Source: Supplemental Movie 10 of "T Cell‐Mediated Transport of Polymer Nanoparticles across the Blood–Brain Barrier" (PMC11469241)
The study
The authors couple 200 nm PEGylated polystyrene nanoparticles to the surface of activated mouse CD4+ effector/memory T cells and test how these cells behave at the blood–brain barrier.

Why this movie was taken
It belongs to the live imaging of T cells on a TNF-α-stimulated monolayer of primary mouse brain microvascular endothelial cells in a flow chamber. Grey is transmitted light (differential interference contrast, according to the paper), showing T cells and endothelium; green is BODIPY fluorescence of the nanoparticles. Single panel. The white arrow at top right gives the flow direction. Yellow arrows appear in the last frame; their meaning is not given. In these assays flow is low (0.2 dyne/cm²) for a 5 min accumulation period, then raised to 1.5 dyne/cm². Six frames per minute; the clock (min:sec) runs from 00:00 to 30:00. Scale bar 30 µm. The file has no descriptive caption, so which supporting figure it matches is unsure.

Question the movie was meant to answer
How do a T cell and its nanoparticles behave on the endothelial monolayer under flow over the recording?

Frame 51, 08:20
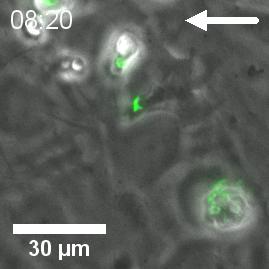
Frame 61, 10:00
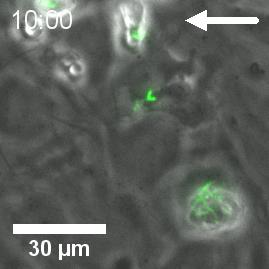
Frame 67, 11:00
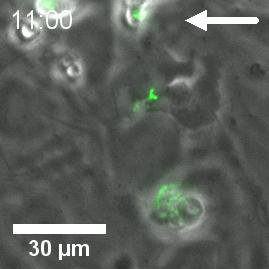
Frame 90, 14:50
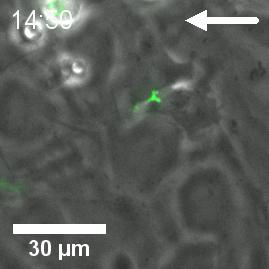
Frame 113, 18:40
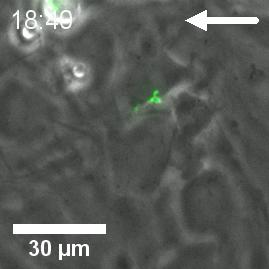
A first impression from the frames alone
The T cell takes its cargo to the probable crossing site, then migrates on without it. Frames show: the cluster follows the crawling cell and stays compact during the bright-to-dark transition. It deforms from about 08:00 and splits by 09:30, then stays within about 1 µm from about 10:00 to 30:00. Meanwhile the dark body gathers, elongates and moves tens of micrometres away with no detectable BODIPY. Inference: particle-bearing rear membrane was caught or shed at the passage. Leukocytes are known to stretch their uropods and leave membrane behind during extravasation. For a carrier strategy, this means the cell and nearly all of its visible load can part at the barrier.

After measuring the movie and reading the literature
T cell drops its nanoparticles after crossing endothelium
One T cell carrying a clump of fluorescent nanoparticles slips under a brain-vessel cell layer, appears to drag the clump a few micrometres, then crawls away without it, as the authors themselves show for this same cell in Figure S11.

T cells crawling on endothelium gather surface-bound particles at the trailing uropod. In this movie one cell does so, crosses and finally parts from its cargo. The limits come first: there is no z-stack, no membrane dye, and the green display is clipped to a flat background. Depth, membrane shedding and a dim residual load are therefore untested.

What is seen is clear. The cluster stays near one point in frames 31-49, while the cell goes from bright to dark. It then deforms and by frames 64-70 lies 6.5 µm away, against the flow; my earlier 7.4 µm rested on one extreme frame. A dim part, about 18% of the signal, stays at the first point. The main part then moves about 2 µm to the end, more than the first reader stated, though part of that is shared with the endothelium. The dark body remains beside it until about frame 105, then withdraws by about frame 121. At 30:00 its rear is about 15 µm from the cluster (by eye).

The first reader placed the load at the crossing site. That holds only for the dim part. Most of it came to rest beyond the bright-to-dark point, after following a cell already dark, which favours release below the monolayer. This is inference, but it agrees with the authors. The cause remains open: shed uropod membrane, or particles lost with their anchors.

Other movies show a range. In Movie 11 the whole visible cluster stays with a dark remnant and does not shift from frame 89 on. In Movie 6 an unmarked cell leaves about two thirds (11873 of 17494 units at the last frame), while the other third still moves with it. In Movie 4 about 1.3k units are left against about 14k carried. So all 4 dark-going cells followed left some signal, and 2 of 4 left all that was visible. These are selected cells, so no rate follows. In Movie 8 the cells viewed stay bright and keep their particles; Movie 9 has none.

The source paper reports the event. Figure S11 is this cell, captioned as dropping its particles after diapedesis. The text describes at least two such cells, separates them from uropod loss on the luminal side (Figure S12), and connects both with partial cargo loss in the static assay. Late uropod release in extravasating neutrophils is also known (PMC10431918). Only the measured two-step split in one cell is added, and it is a lead, not a finding.

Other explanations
1) Uropod torn off and left on the luminal side, as in Fig. S12/Movie 11 (about 15%). For: the cluster deforms and about 18% stays at the bright-to-dark site. Against: no dark round remnant as in Movie 11; the main cluster moves 6.5 µm after the cell has darkened, whereas Movie 11's cluster stays within about 1 px from frame 89.
2) Endothelium traps or takes up the cluster (sole cause about 5%; as a contributor, untested). For: late movement partly follows the endothelium. Against: nothing measured; depth is unresolved.
3) The dark body is a different cell (about 3%). Against: continuous through the dense frames; marked as the same cell by the authors.
4) Drift, focus or bleaching (under 2%). Against: total flux 19.3k to 17.7k over frames 46-181; separation far exceeds drift.
Compatible with the best reading: a thin tether or dim residual load, not excluded.

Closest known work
PMC11469241 (source; opened): nearest; same cell, same event, same reading. Left as new: only the displacement and split measurements in this one cell.
PMC10431918 (opened, passages read): uropods of extravasating neutrophils stay trapped at the vessel wall, elongate and detach late. Same rear-retention principle; differs in cell type, in vivo setting and absence of cargo; no membrane loss in the passages read.
PMC13694715 (search opening only): GPR84 and uropod de-adhesion; no cargo. A search for particle loss from immune-cell carriers at transmigration gave no closer case.

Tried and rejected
Whole-frame registration locked to the overlays; replaced by endothelial patches. Misplaced tracking boxes for Movies 6 and 11 were rerun correctly. Displacement of 7.4-8 µm from a single frame was cut to 6.5 µm. Zero green on the body as proof of full unloading: rejected, display clipped. My earlier statement that the Movie 6 cell leaves both fragments was wrong: one fragment keeps moving with it. Cell swap: rejected on dense frames.

